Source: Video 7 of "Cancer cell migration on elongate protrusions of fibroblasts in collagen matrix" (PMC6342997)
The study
The authors mix human cancer cell lines with human fibroblasts, in flat cultures and as mixed spheroids embedded in 3D collagen gel, film them, and test what adhesion molecules do using blocking antibodies and siRNA.

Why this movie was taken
It is the fibronectin-knockdown condition of the 3D invasion assay. WI-38 fetal lung fibroblasts (no colour) were transfected with siRNAs against fibronectin, then mixed with untreated Panc-1 pancreatic cancer cells carrying GFP (green marks cancer cells; it is not an activity reporter). The mixed spheroid was embedded in collagen and pre-incubated for 22 h before filming. Single panel: phase contrast with GFP signal overlaid, one representative spheroid, images every 30 min; the printed clock runs from 0h00m to 20h00m of recording. Scale bar 50 µm. The comparison movie, with fibroblasts not depleted of fibronectin, is a separate file (Video 3) and is not shown here.

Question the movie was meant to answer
When the fibroblasts are depleted of fibronectin, what do the cancer cells and the fibroblasts each do in and around the spheroid over time?

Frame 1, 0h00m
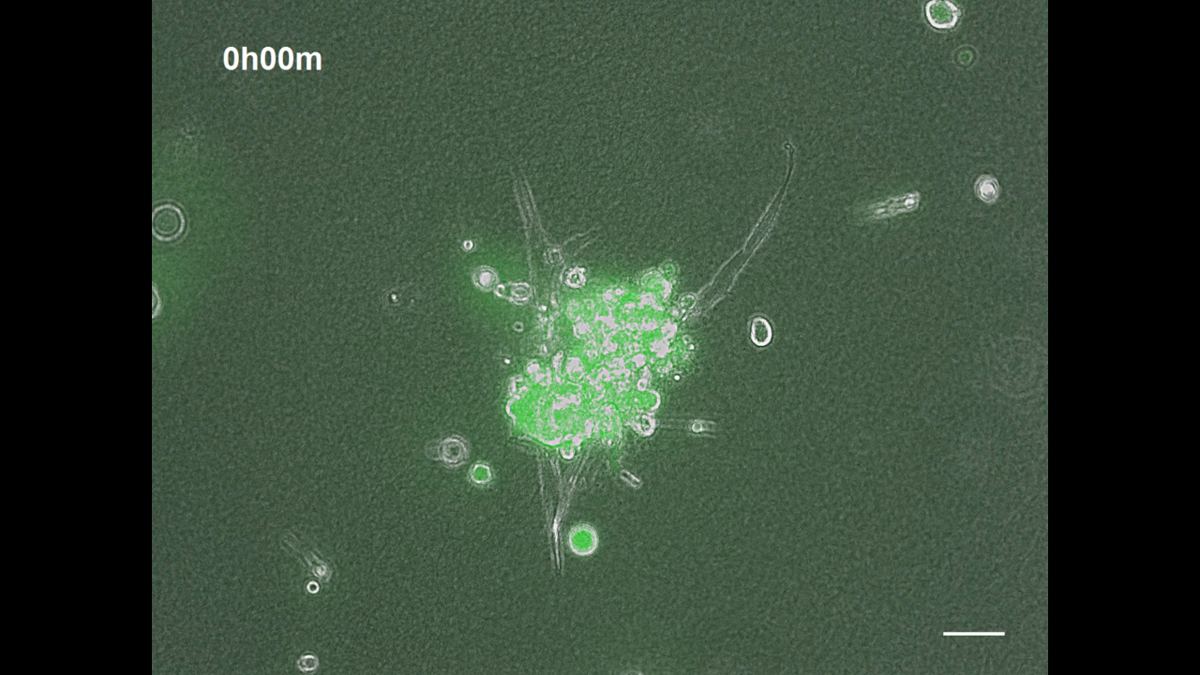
This spheroid mixes two human cell types in collagen: Panc-1 pancreatic cancer cells, identified by GFP, and unlabelled WI-38 fibroblasts. In other co-cultures, fibroblasts often lead invasion by pulling on and remodelling collagen, opening tracks and sometimes towing cancer cells that adhere to them. Fibronectin, which fibroblasts secrete and assemble into fibrils on their surfaces through integrins such as α5β1, could provide the grip for that adhesion. Fibroblasts can also hold collagen directly through other integrins, so losing fibronectin need not stop them from migrating. The experiment therefore asks whether the two behaviours separate: can the fibroblasts still invade, and do the cancer cells still follow?

After 22 h in the gel, the fibroblasts have already started invading. Long, thin, GFP-negative cells or processes radiate from several sides of the spheroid, some reaching more than 100 µm into the collagen. The cancer cells remain mostly in a compact, two-lobed mass with rounded edges, and no clear GFP-positive column follows the fibroblast extensions. A few round GFP-positive cells sit apart in the gel; they probably were embedded as single cells, since their shape gives no sign of active migration. One frame cannot show movement, nor how much fibronectin remains after knockdown.

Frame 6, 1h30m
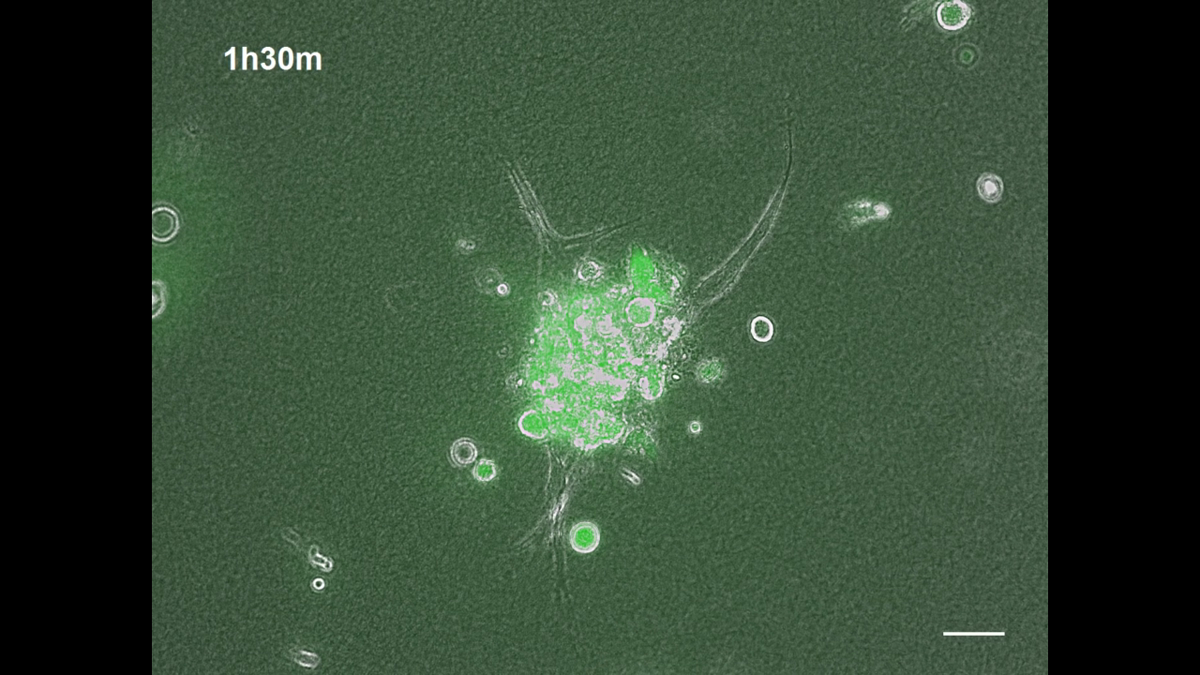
The fibroblasts keep working their way into the collagen despite the fibronectin knockdown, while the cancer cells mostly reshuffle within the spheroid. The side branch of the upper fibroblast process lengthens by roughly 40 µm, the lower bundle reaches further out and gains a side branch, and the long upper process now seems to continue as a faint thread past its former tip. Advance at this pace suggests that fibroblasts can still grip collagen, probably through collagen-binding integrins, although some fibronectin may remain.

The GFP-positive cells fill the notch between the two lobes, giving a single, more even mass. Cancer-cell cohesion, perhaps helped by pulling from fibroblasts inside, could drive this. One GFP-positive cell or small group pushes out a short, pointed protrusion at the upper edge, and a blurred GFP-positive cell now sits just off the flank, so the cancer cells are not inert. Neither tracks along a fibroblast process. The isolated round GFP-positive cells barely move, supporting the earlier reading.

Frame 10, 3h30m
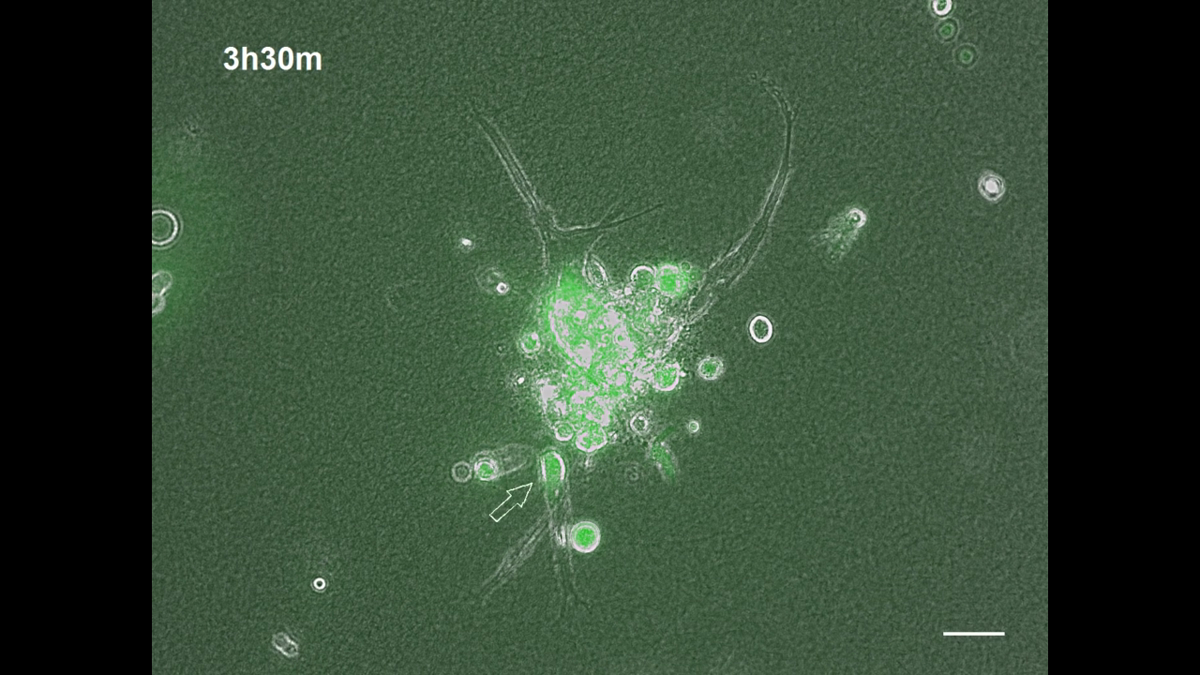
The first cancer cell now leaves the spheroid along a fibroblast route, so the knockdown has not abolished following. The GFP-positive cell marked by the arrow began rounded at the lower margin, tapered toward the base of the fibroblast bundle, then moved about 25 µm in the last half hour and lies elongated along the bundle, apart from the mass. It may grip the fibroblasts through residual fibronectin or another adhesion molecule, or simply use the collagen track they opened; this view cannot separate these, or fully exclude overlap in depth.

The fibroblasts still go further: the upper process and the lower side branch each lengthen by roughly 50 µm. Elsewhere, a GFP-positive cell off the lower flank stretches and drifts outward with no visible fibroblast beside it, suggesting some independent motility. The pointed cell at the upper edge pulls in its protrusion and rounds up. The spheroid margin looks looser, with more individual rounded cells, which tempers the earlier idea of increasing cohesion.

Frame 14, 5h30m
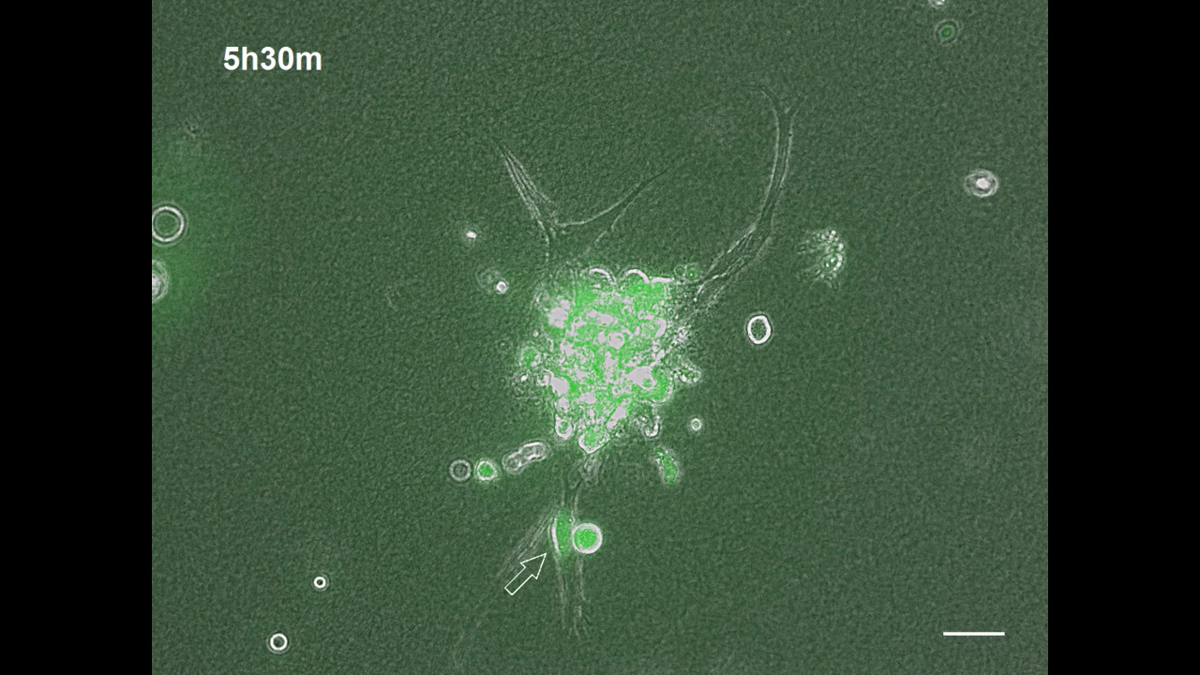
The arrowed Panc-1 cell keeps travelling along the fibroblast bundle, then stalls. It covers about 50-60 µm, mostly in the first hour, and stops near the bundle's fork, beside the stationary round GFP-positive cell. Sustained movement along the bundle axis makes chance overlap less likely. The cell advances further than the main fibroblast tip, so simple towing by that tip is unlikely; it probably crawls along the fibroblast surface or track, though a moving fibroblast body could carry it. The round cell or the fork may obstruct it.

Fibroblast invasion now becomes uneven: the lower branches extend, but the upper left process withdraws by roughly 30-40 µm. That suggests turnover of protrusions and their collagen attachments, not necessarily a fibronectin-loss defect.

No second cancer cell clearly follows. The GFP-positive cell off the lower flank shortens and barely advances, weakening my suggestion of independent motility, while another beside the spheroid is drawn back to its edge, consistent with cohesion or fibroblast traction.

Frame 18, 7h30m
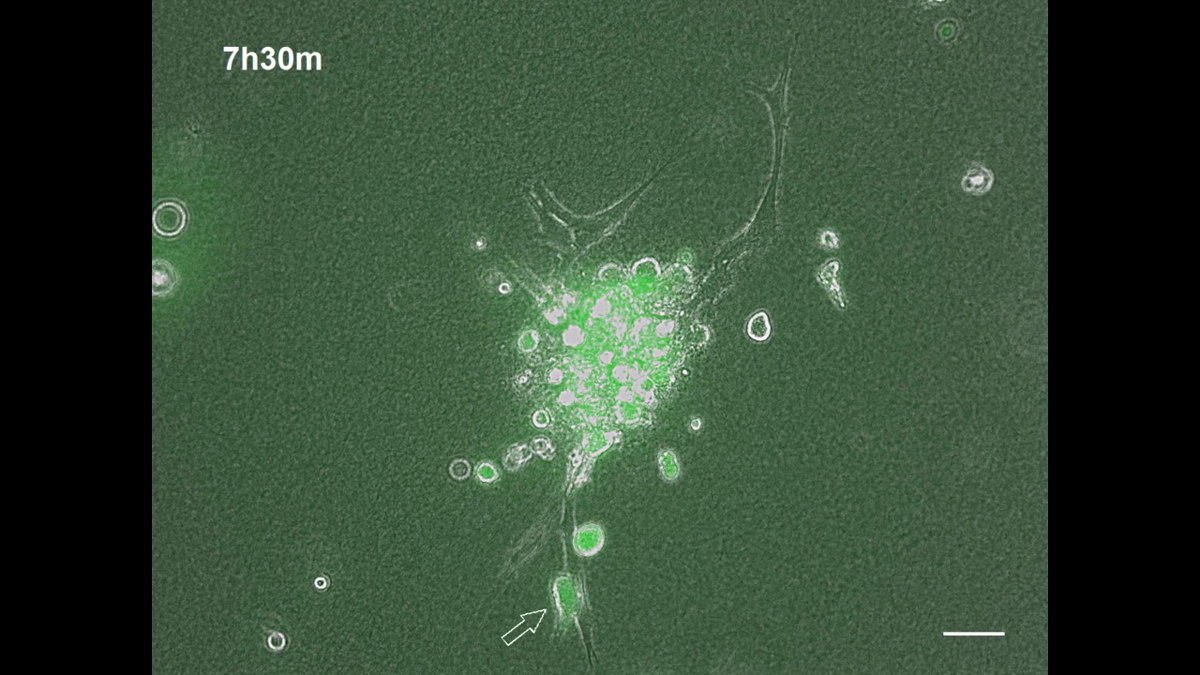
The arrowed Panc-1 cell resumes its journey along the fibroblast bundle, so its stop near the fork was only a pause. It covers about 50 µm, fastest in the first half hour, and keeps to the main strand with a blunt rear and, at first, a tapered front. The round GFP-positive cell beside the bundle hardly moves as it passes, which argues against the gel carrying both. The arrowed cell probably crawls on the fibroblast or its collagen track using residual fibronectin or other adhesions, although carriage by a moving fibroblast body remains possible.

A fibroblast now probably takes the same exit: a GFP-negative cell body pushes out below the GFP-positive cap at the spheroid's lower end and tapers into the bundle. Other processes turn over unevenly. The lower strand and upper right process lengthen by roughly 30 and 50 µm, while the upper left process withdraws another 40 µm or so and the far end of the lower left branch disappears, by retraction or by leaving focus.

No second cancer cell enters the route; GFP-positive cells at the left and lower flanks round up, so following remains rare here. Away from the spheroid, an isolated pair of cells separates and its GFP-positive member starts to move off with no visible fibroblast.

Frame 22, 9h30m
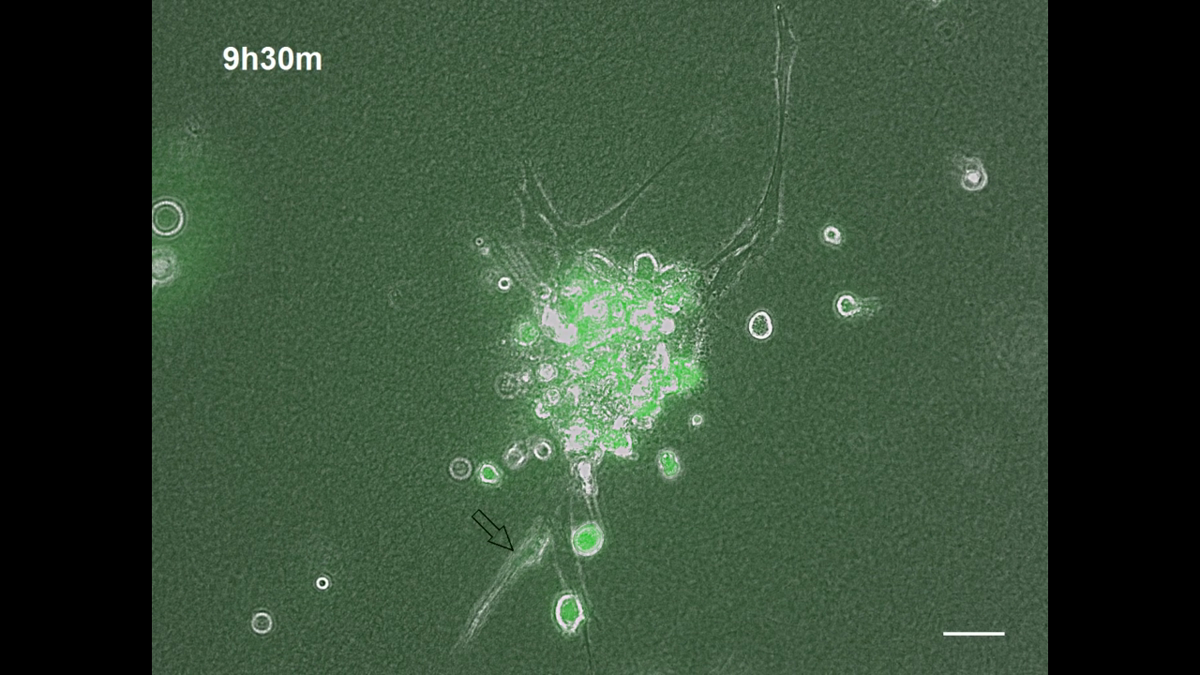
A fibroblast now leaves the spheroid without taking any visible cancer cell with it, separating the two behaviours more clearly than before. The GFP-negative cell marked by the dark arrow extends from the spheroid's base as a thick spindle into its lower left branch, along the route that branch had used before. Its rear comes free between 8h30m and 9h00m, then moves more slowly, while its front advances roughly 70 µm over the whole interval. This is probably front traction on collagen followed by rear release, with too little adhesion to Panc-1 cells to tow them; residual fibronectin remains unmeasured. The spheroid's lower end blunts as the rear releases, although a small unlabelled body stays at the base of the bundle.

The Panc-1 cell that followed the bundle advances only 10-15 µm and rounds up, so its migration has slowed again. The upper right fibroblast process extends beyond view. A GFP-positive bulge appears on the spheroid's right flank, but no visible fibroblast leads it outward.

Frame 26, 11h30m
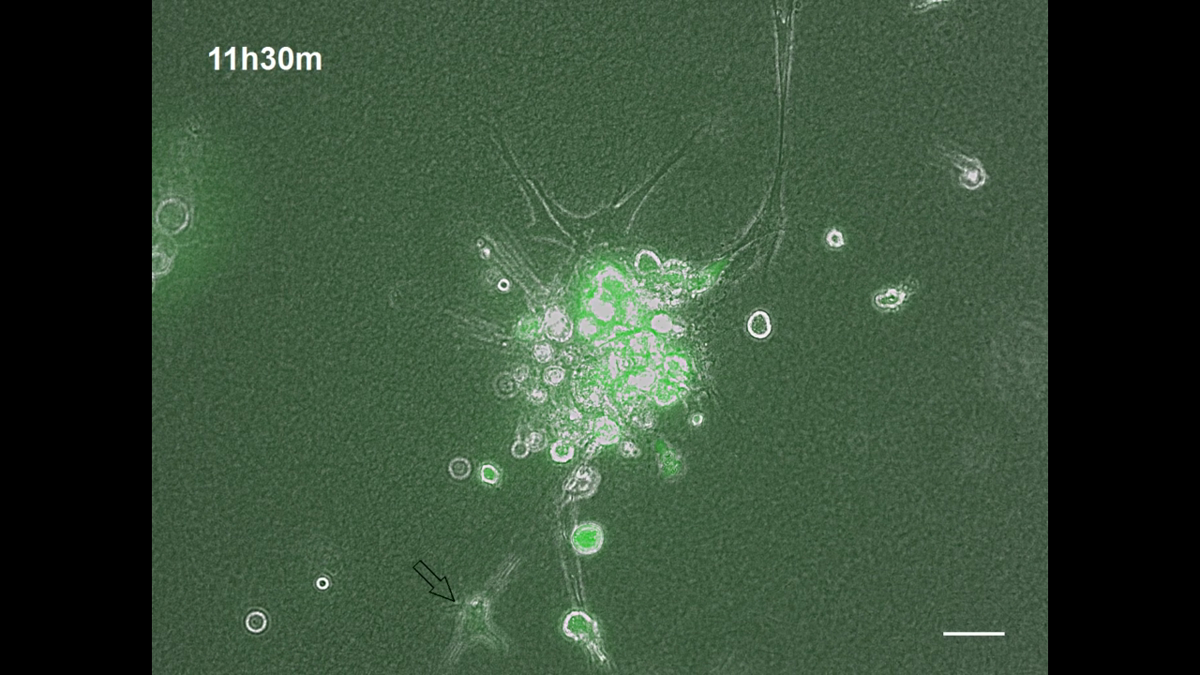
A second cancer cell may now be starting to follow a fibroblast. On the spheroid's upper right shoulder, a GFP-positive cell is rounded at 10h30m, then stretches and by 11h30m tapers along the base of the long fibroblast process. It remains joined to the mass, so it could be crawling or being pulled outward by adhesion; it has not yet escaped.

The detached, arrowed fibroblast keeps migrating. Its body moves about 75 µm outward, then its spindle front forks into several processes while a thin tail trails, probably as it explores collagen for new holds. The upper left process, which had withdrawn, regrows by about 50 µm, supporting reversible turnover. At the bundle's base, an unlabelled cell fans out at 11h00m, then rounds up.

The earlier Panc-1 follower gains only about 12 µm. A pointed process appears at its front along the strand; GFP is not detectable in it, so it could be a thin protrusion of a repolarizing cancer cell or part of a neighbouring fibroblast. The isolated GFP-positive cell travels about 35 µm with no visible fibroblast, so Panc-1 cells keep some motility of their own.

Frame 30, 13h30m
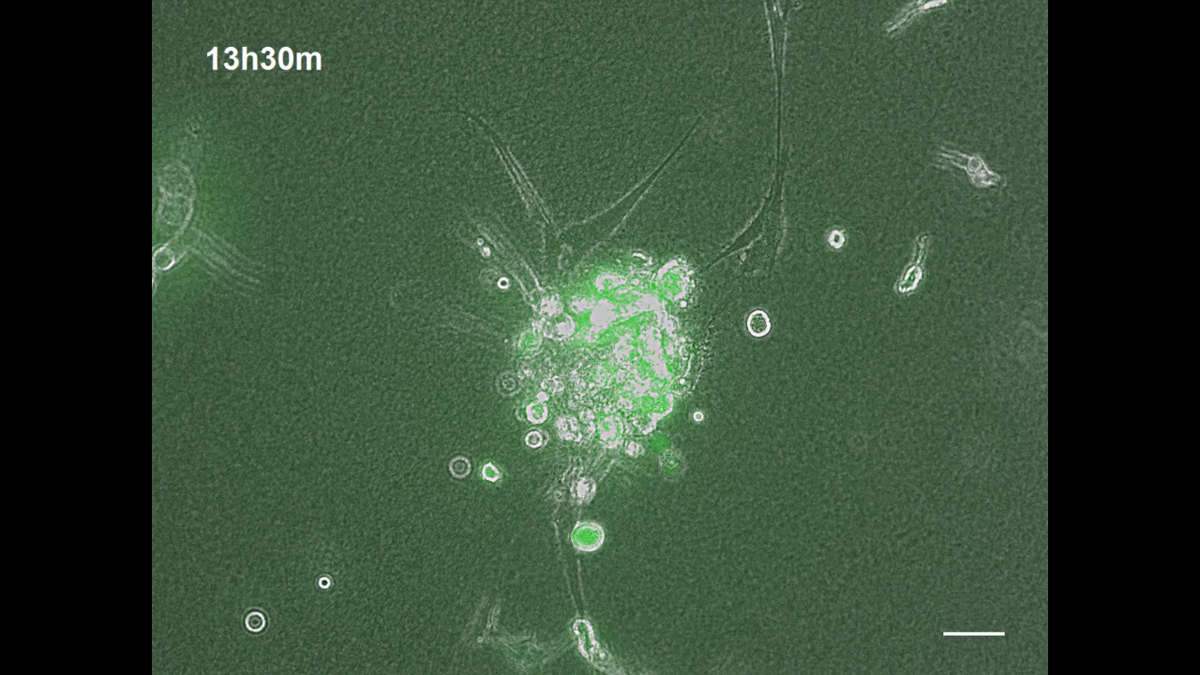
The possible second follower fails: the Panc-1 cell on the upper right shoulder reaches about 10 µm further along the fibroblast process by 12h00m, then pulls back nearly 40 µm, mostly in the next half hour, and rounds up against the spheroid. The fibroblast process stays in place, so the cancer cell did not retract because its guide withdrew. Its hold probably gave way to its own contractility and cohesion with neighbouring cancer cells; weak fibronectin-dependent adhesion fits, but one cell cannot prove it.

The fibroblasts remain invasive. The detached one draws in its tail, moves roughly 30-40 µm and sends a side process toward the bundle, which by 13h00m reaches the flank of the first Panc-1 follower, at least in projection. GFP-negative processes newly spread about 60 µm from a neighbouring aggregate. The follower itself stretches along its strand but gains only about 10 µm.

The isolated Panc-1 cell moves another 20-25 µm and elongates, still visibly GFP-positive, again with no fibroblast in contact. Cancer cells here can therefore migrate alone, so the poor following is not simply immobility.

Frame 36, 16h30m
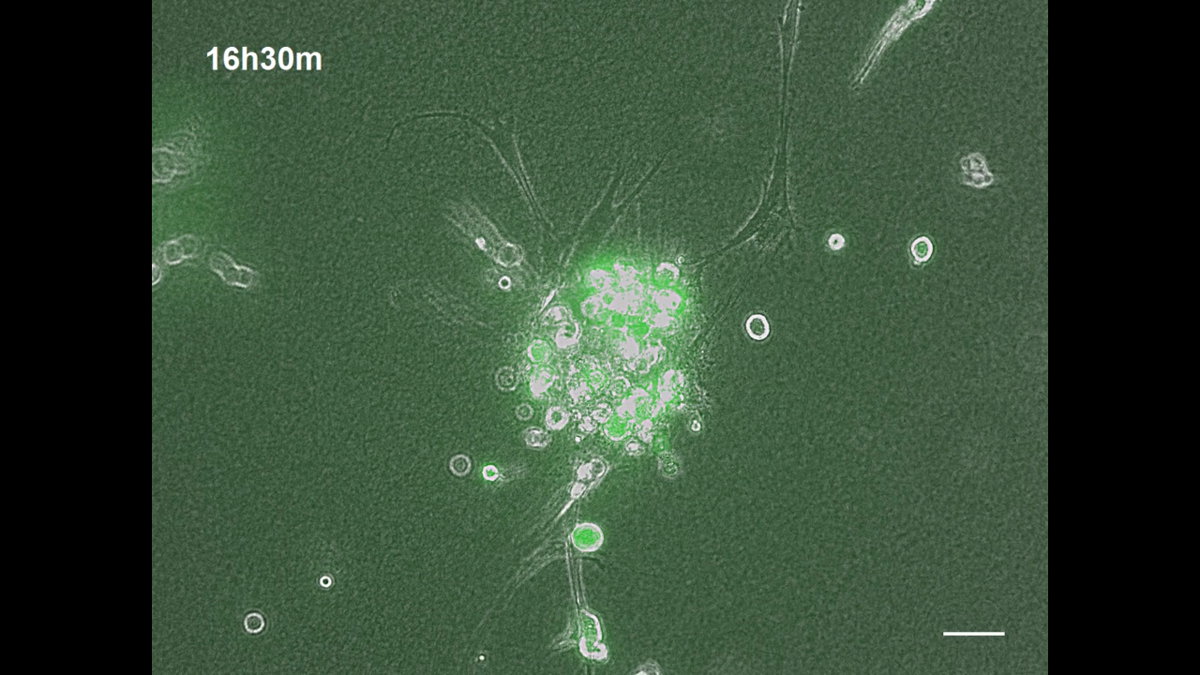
A second fibroblast now pulls free of the spheroid without taking a visible cancer cell. The GFP-negative spindle on the upper left flank stays attached until about 15h30m; by 16h00m its rear is free and rounded. Its rear then sits roughly 40 µm further out, while its front gains about 25 µm. The repeat supports my reading of front traction on collagen followed by rear release, with too little grip on Panc-1 neighbours to tow them.

The Panc-1 follower, nearly stationary and more compact, is now met by another cell. In the region of the detached fibroblast's side process, an unlabelled body rounds up at 14h00m, reaches toward the follower by 15h00m and lies against its flank by 16h00m, so contact between the two cell types is still being made. A separate strand from that region arcs back to the bundle, so probably more than one fibroblast is there. A bright rounded body also forms at the follower's outer tip at 14h00m and stays.

Other fibroblasts keep exploring. The unlabelled cell at the bundle's base spreads, then polarizes from 15h30m into an outward spindle, and the upper left process bends and extends about 60 µm. No new follower appears, and cancer cells in the spheroid look more individually rounded, perhaps from weaker spreading or contacts. The isolated Panc-1 cell also rounds up after 15h30m.

